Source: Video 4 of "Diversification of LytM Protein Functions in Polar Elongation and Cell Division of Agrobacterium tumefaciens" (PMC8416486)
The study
The authors delete, deplete or overproduce LytM-domain proteins, a family linked to cell wall hydrolysis or its regulation, in the rod-shaped plant pathogen A. tumefaciens. Wild-type cells elongate from one pole, then constrict at mid-cell and divide.

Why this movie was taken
To follow individual cells while the LytM-family protein DipM runs out. In this strain the native dipM gene is deleted and the only copy needs the inducer IPTG. Cells were grown without IPTG in liquid for 6 h, then placed on a 1.25% LB agarose pad without IPTG, at about 23 °C. One field, differential interference contrast (DIC), grey, no fluorescent marker; relief shading is optical. One image every 5 min; the clock (h:min) runs from 00:00 to 17:40 and counts from the start of imaging. Scale bar 2 µm.

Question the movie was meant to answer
How do growth, shape, division and survival of single cells change, if at all, as DipM is depleted?

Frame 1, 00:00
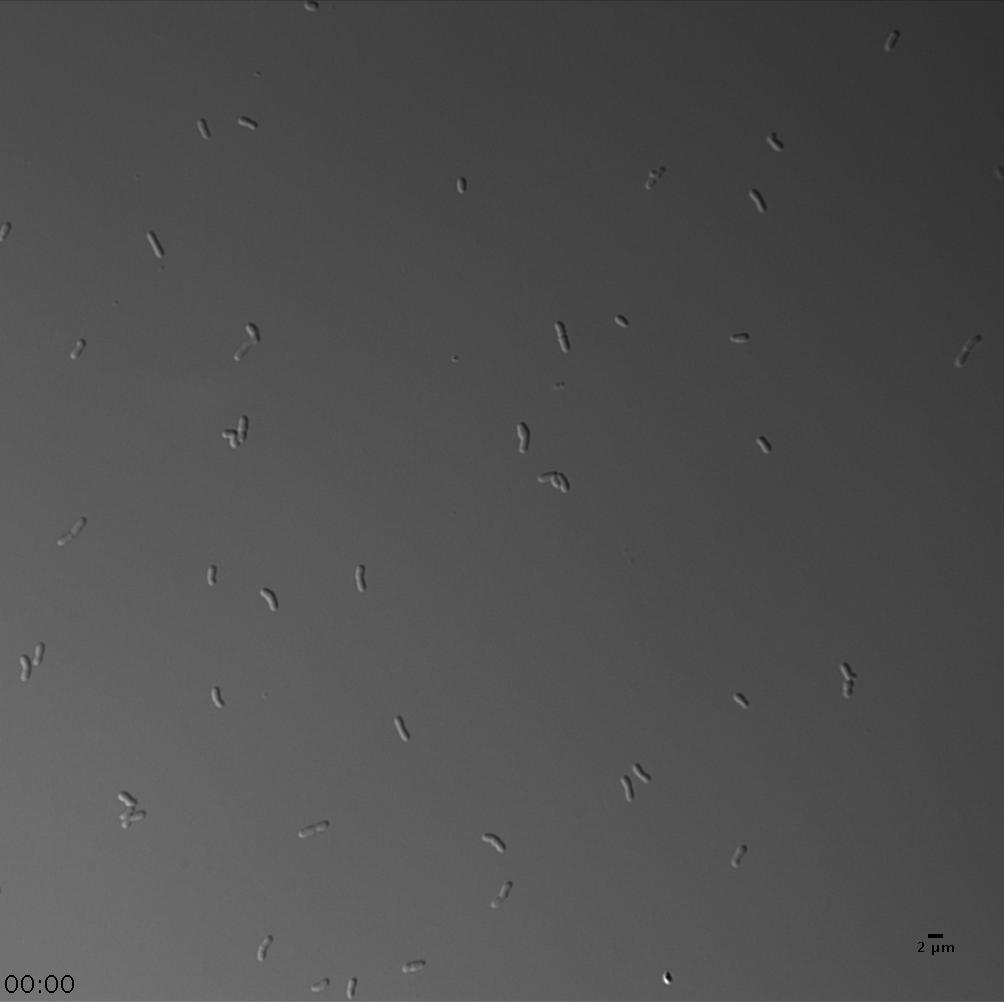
Agrobacterium tumefaciens is a Gram-negative rod whose shape and turgor resistance depend on a thin peptidoglycan sacculus between its inner and outer membranes. The cell inserts new wall mainly at one pole, then redirects synthesis to mid-cell, where the division machinery constricts the envelope. Daughters part only if hydrolases cut the septal wall they share, in step with synthesis and outer-membrane invagination. LytM-family proteins often control that cutting: in E. coli, EnvC and NlpD activate amidases, and in Caulobacter, loss of DipM disturbs division and envelope integrity. Here no new DipM should be made without IPTG, so existing protein falls by dilution and turnover, testing which steps need it.

Six hours into depletion, the population still looks mostly like separate short rods, many roughly 2–4 µm long, so enough DipM probably remained for recent divisions. Several cells are waisted near the middle, consistent with constriction, though one frame cannot show whether it is progressing or stalled. Some rods are bent or slightly bulged, and a few small groups look forked, which could be early mislocalised growth or just touching cells. A few pale, low-relief cells may have lost cytoplasm, but growth over time must decide whether they are alive.

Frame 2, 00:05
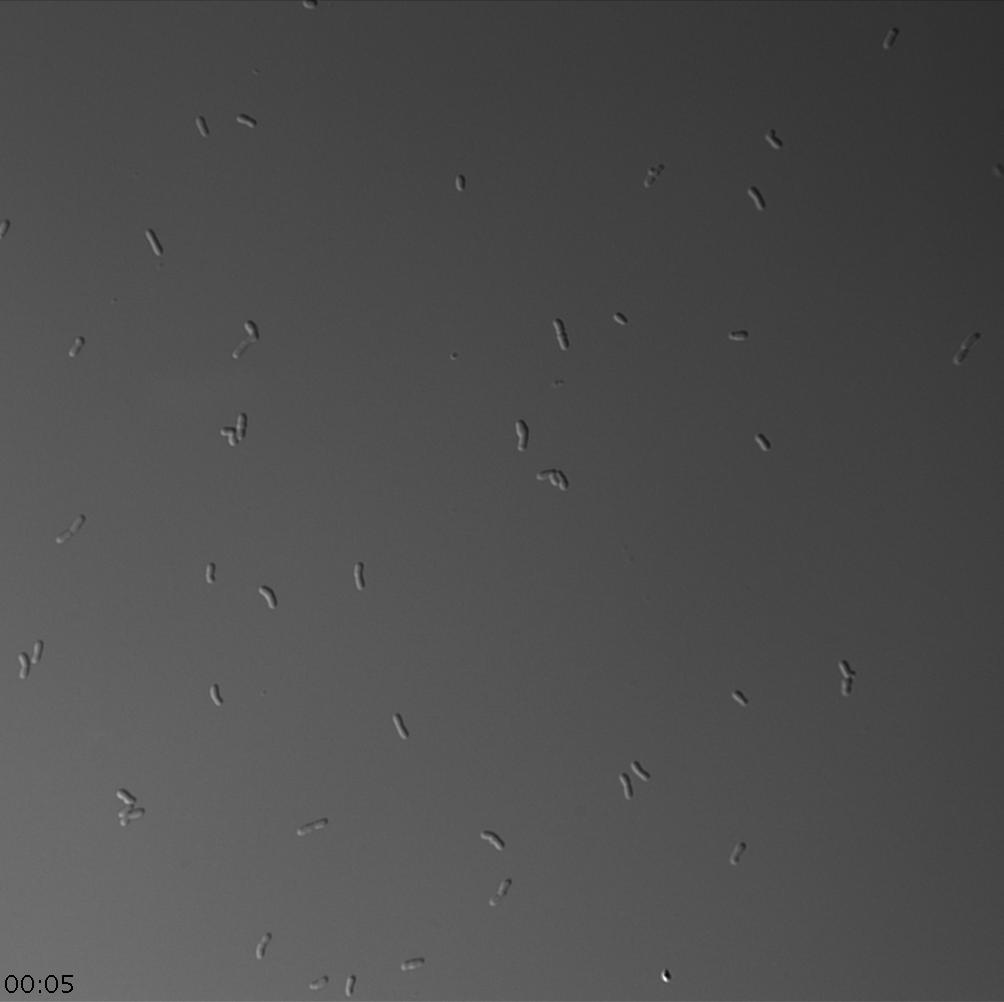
The cells show no detectable growth, division or lysis over these five minutes; the whole field shifts together, which is stage drift and not motility. That is expected. A rod that doubles in roughly two to three hours, a plausible rate for *A. tumefaciens* at this temperature, would lengthen by only 2–3% in this time, less than 0.1 µm and below what these images can resolve.

The waisted rods keep the same mid-cell narrowing, so slow constriction cannot yet be told from a division site stalled for lack of DipM. The bent rods and the forked groups also hold their shape, as expected if stiff peptidoglycan sets their form. The pale, low-relief cells keep their outlines, so their envelopes are not visibly collapsing, but that does not show that they are alive. This interval therefore serves as a baseline for judging later elongation, branching or swelling.

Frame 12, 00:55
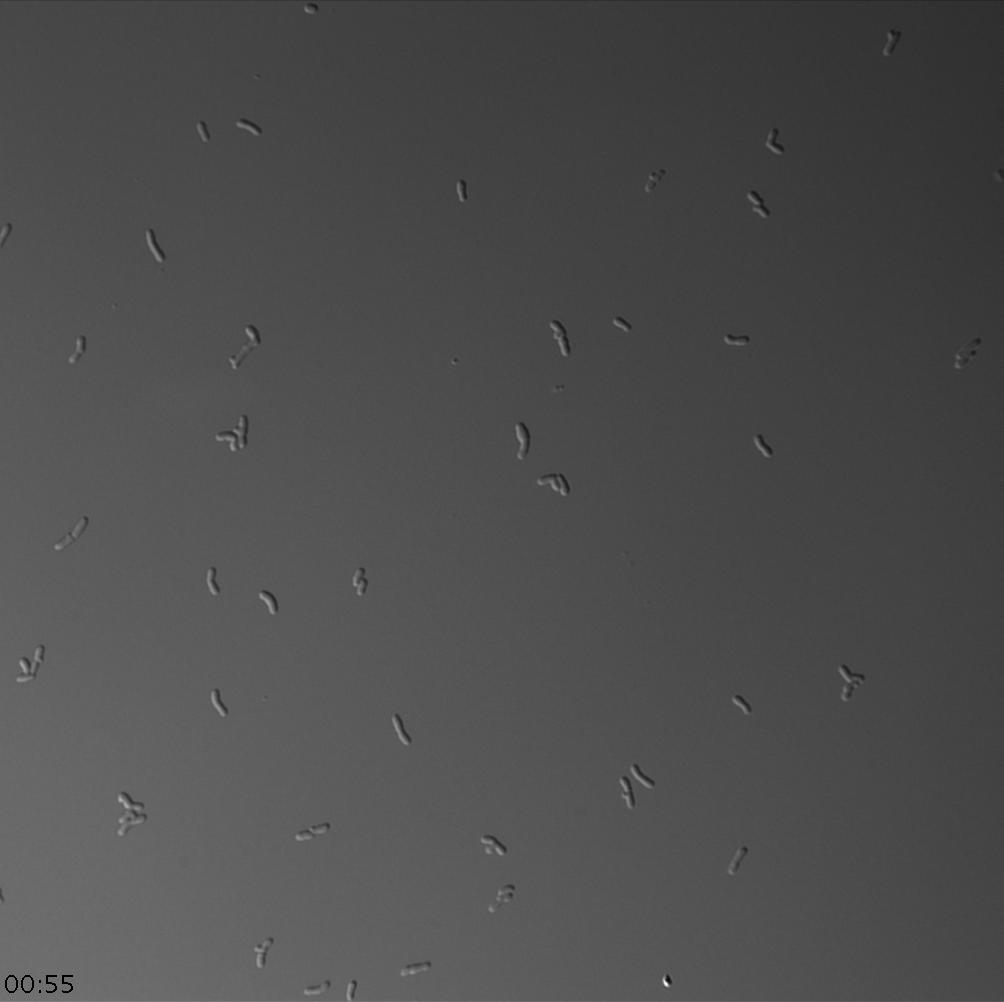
The cells are still growing and constricting, so whatever DipM remains, or other enzymes, still supports elongation and much of division. Many isolated rods have lengthened by roughly a quarter or more in 50 minutes, while keeping a nearly constant width, as expected if new wall is added at one pole.

Several waisted cells were progressing, not stalled. One rod narrowed at mid-cell over about 25 minutes, then its halves slid past each other into a compact, side-by-side pair; others ended offset or in a V. In wild-type *A. tumefaciens*, daughters grow from the new poles made at division, so these poles probably push against and past each other. DIC cannot show whether the septal wall is fully cut. Some forks may therefore be daughter pairs, although a few Y-shaped or bulged cells could be true branches.

A pale cell also elongated and its halves became offset, which weakens my earlier suggestion that low relief means lost cytoplasm. No clear lysis is visible.

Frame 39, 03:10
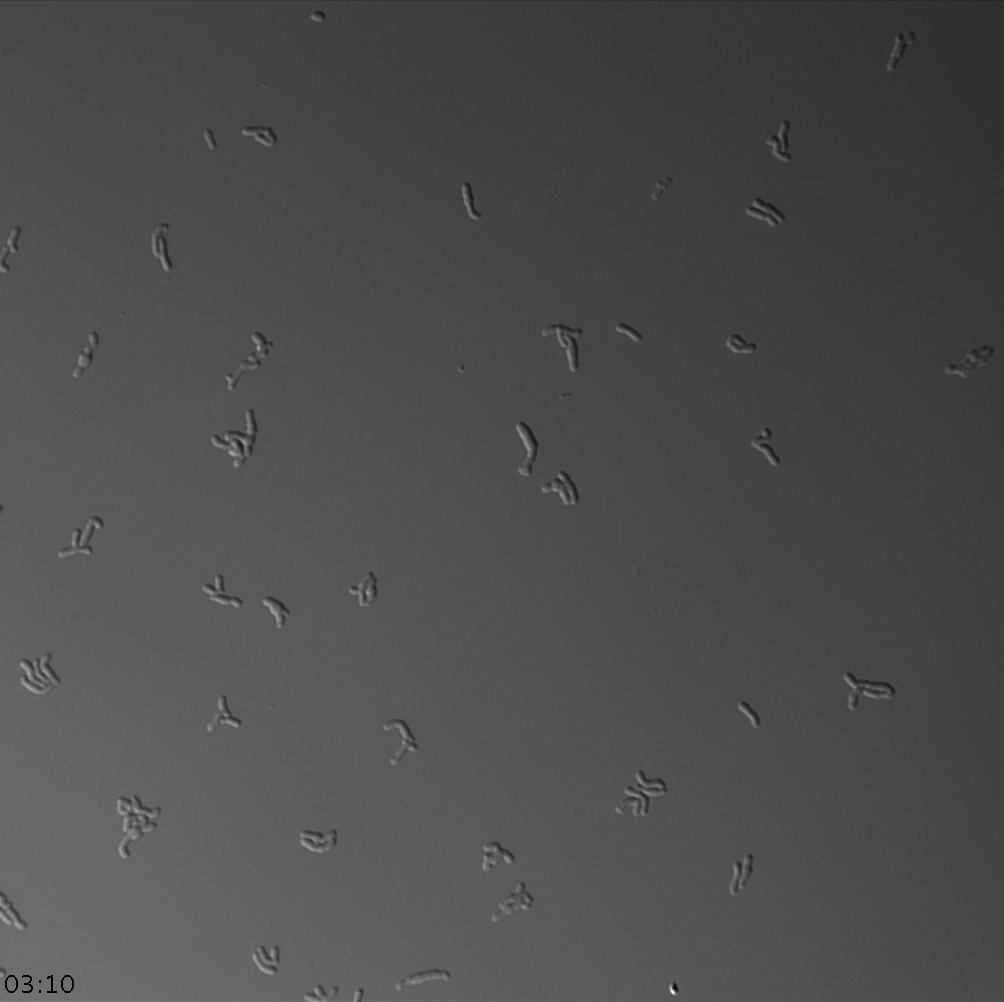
Most cells are still adding envelope, but new tips increasingly emerge from division-site regions, turning simple rods into Y- or T-shaped groups. One slightly bent rod pushes out a side bump near its middle by about 01:20 and is clearly three-armed by 02:25; a neighbour follows about 20 minutes later, and a pale cell with a visible mid-cell junction sprouts an arm beside it. Growth machinery is therefore active near these sites. Probably, falling DipM slows septal cutting, so joined daughters extend new poles sideways, or one cell builds a true branch. Cleanly separated daughters sliding past each other could give similar outlines, and DIC cannot show whether the cytoplasm is shared.

Other families form nearly parallel rods or fans, consistent with continuing division. Response varies: one rod lengthens strongly without dividing, while a few small cells barely grow. Widths stay roughly constant in most arms, with no clear wave of swelling or lysis, so the most evident change so far is in cell arrangement and shape, not survival.

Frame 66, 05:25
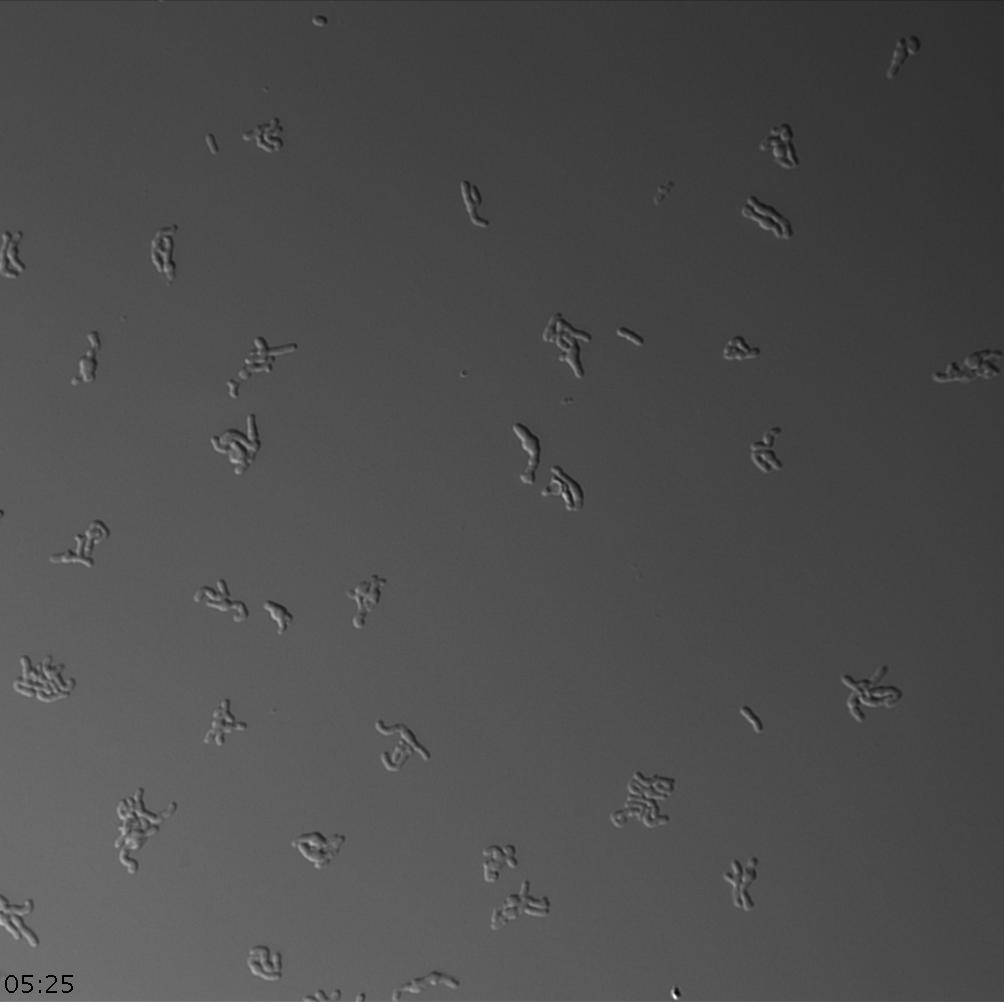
Envelope growth continues, but it is being spread over more tips and junctions, and growth is increasingly separated from the release of independent daughters. A simple Y-shaped group gains several short, knobby arms, another family pushes out a long, straight arm, and a curved group folds its lower part into a loop. Probably, constriction sites still form but septal cutting lags, so new poles grow out from cells that remain attached. Continued division in families that simply stay packed together could also add arms, and DIC cannot resolve the septa.

Shape control is now also loosening: one rod ends in a rounded bulb clearly wider than its shaft, a pale cell has a swollen body between narrower ends, and a parallel pair lengthens while bulging in places. The near-constant widths I noted earlier no longer hold for these cells, perhaps because wall synthesis and cutting are locally unbalanced.

Three isolated rods behave differently. Two roughly doubled in length by about 03:10 and have since almost stopped, and the third has not grown at all, while most families enlarged their footprint by about 60% in this interval. I see no clear lysis, so the swollen cells seem to be keeping their envelopes intact.

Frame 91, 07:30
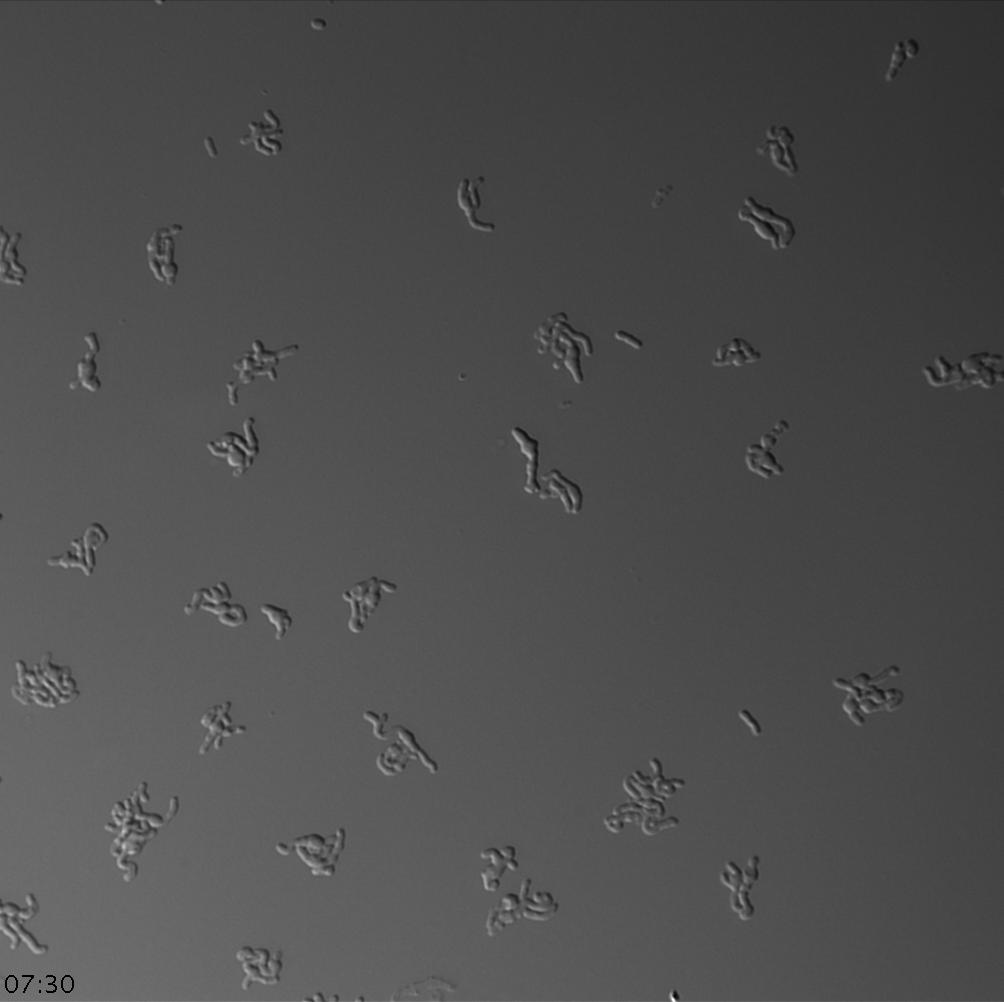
Growth continues more slowly and makes arms thicker as well as longer, and one family has now lost its envelope integrity. A knobby group at the field's edge, still in firm relief at 06:10, fades within about 25 minutes to a faint, flattened patch and does not recover. Neighbours stay sharp, so this is probably lysis, with loss of the dense cytoplasm that gives DIC contrast. A likely cause is turgor tearing wall weakened where synthesis and cutting are mismatched, though an outer-membrane defect could contribute.

Elsewhere, most families widen their footprint by about a third, roughly half the gain of the previous interval, while becoming thicker and more knobby. One family extends an arm ending in a rounded bulb, the bulges of the parallel pair grow, and one curved arm forks at its tip, so new growth sites still arise. In *A. tumefaciens* lacking the polar protein PopZ, growth poles widen and split into Y and X shapes [PMC5686542], so tip splitting is a possible route here besides delayed daughter separation.

The three isolated rods keep smooth, normal outlines. Two of them had doubled in length without deforming before they stopped, so elongation alone does not distort a cell. Perhaps deformation needs repeated attempts at division without enough DipM.

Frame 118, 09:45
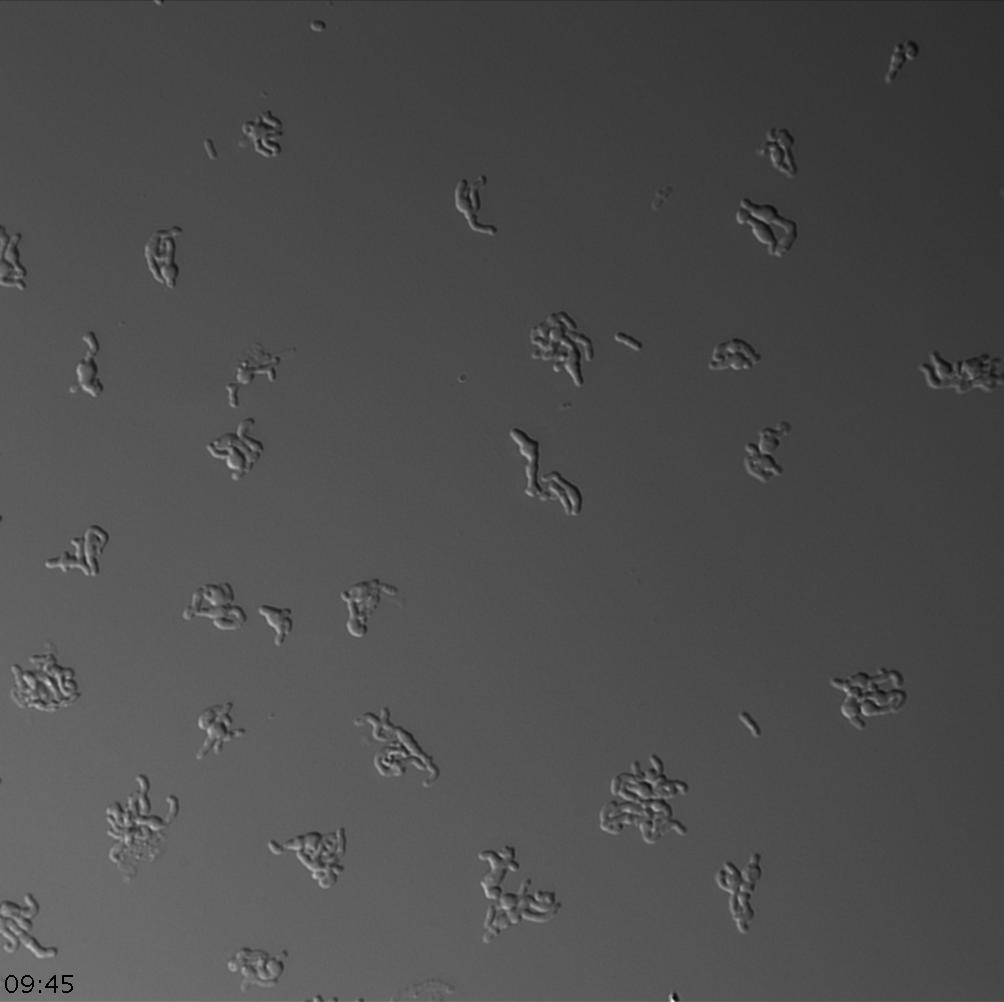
Lysis is now spreading, but it usually takes part of a family, not all of it, and it is abrupt. In one large knobby family, the lower lobe is firm at 08:45 and broken-looking by 08:55, spreads into a smooth, pale patch by 09:20 and is granular debris by 09:30. Probably a weakened wall let the envelope balloon, then burst; the patch could also be spilled cytoplasm. Another family loses its long, straight arm and adjoining body between 08:10 and 08:15, yet its lower members persist. In a fan-shaped family, a broad pale lobe and its top arm crumple between 08:20 and 08:25, probably through sudden loss of turgor.

This selective loss argues against one cytoplasm shared throughout these families: at least some compartments were probably sealed by membrane, even if their walls or outer membranes remained attached.

Survivors grow modestly, with footprints up by less than a fifth, and mostly widen. The two arms of the parallel pair bulge and bow apart around a gap, and two neighbouring groups grow into contact. The three isolated rods keep their outlines, but one has begun to lose relief, so an arrested rod may not be fully protected.

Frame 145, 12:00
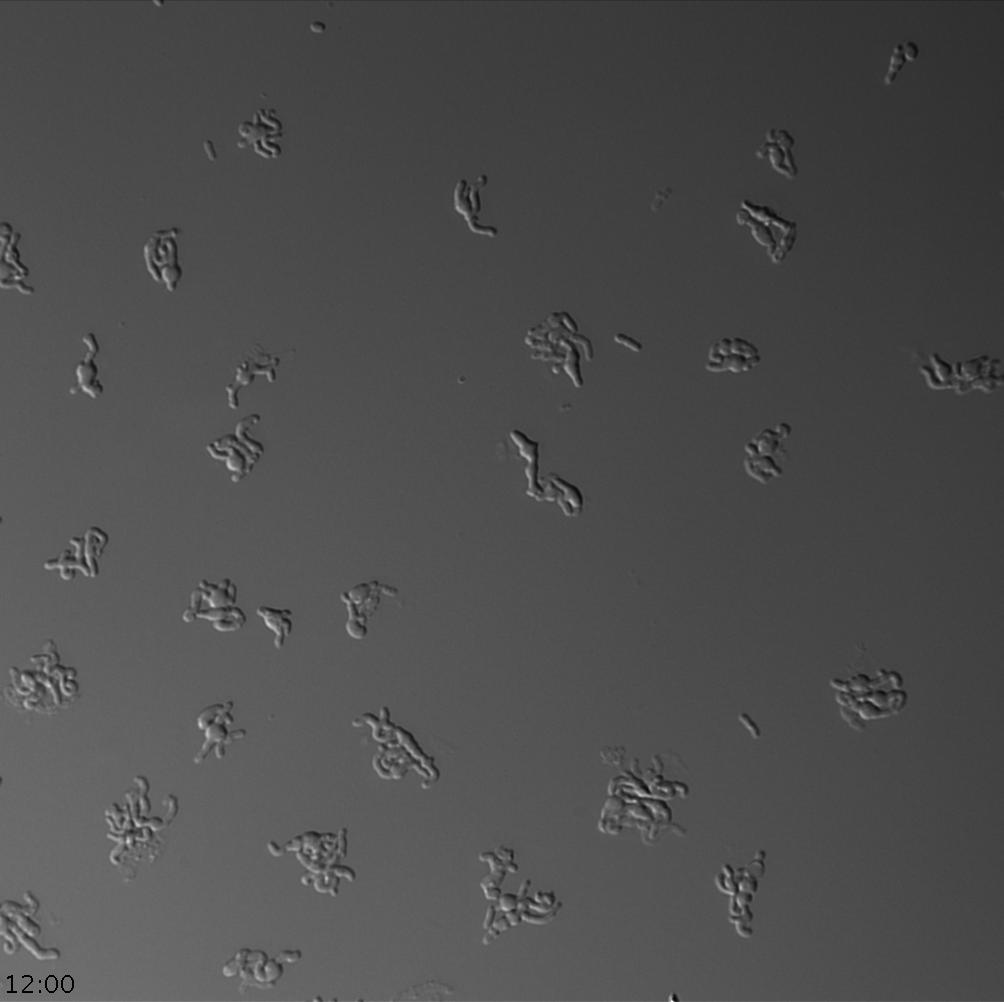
Growth is now slow and confined to a few families, while lysis removes single compartments abruptly. The largest knobby family keeps its packed arms until 11:30; five minutes later a granular patch lies beside its upper edge and the surviving arms look creased and rearranged, probably because a turgid neighbour burst and stopped pressing on them. In a second big family, a lower arm whose base had swollen for hours loses firm relief between 11:40 and 11:45. The parallel pair's bulged upper arm becomes creased at about the same time. A further family keeps the speckled body it already had at 09:45 while its terminal bulb stays smooth and enlarges. Losing one part and sparing the rest again suggests membrane-sealed compartments.

Some survivors still build envelope: a triangular family splays new short arms from its lower lobe, and another extends an arm with a swollen tip. Most groups gain only about a tenth in footprint, and the wall defect, nutrient limits or pad drying may be slowing them.

One of the three isolated rods has by now lost about a fifth of its relief and shortened slightly, while another keeps full relief, so the first may be losing contents. Arrested rods could be dormant or dying, and they are weak evidence that damage requires growth.

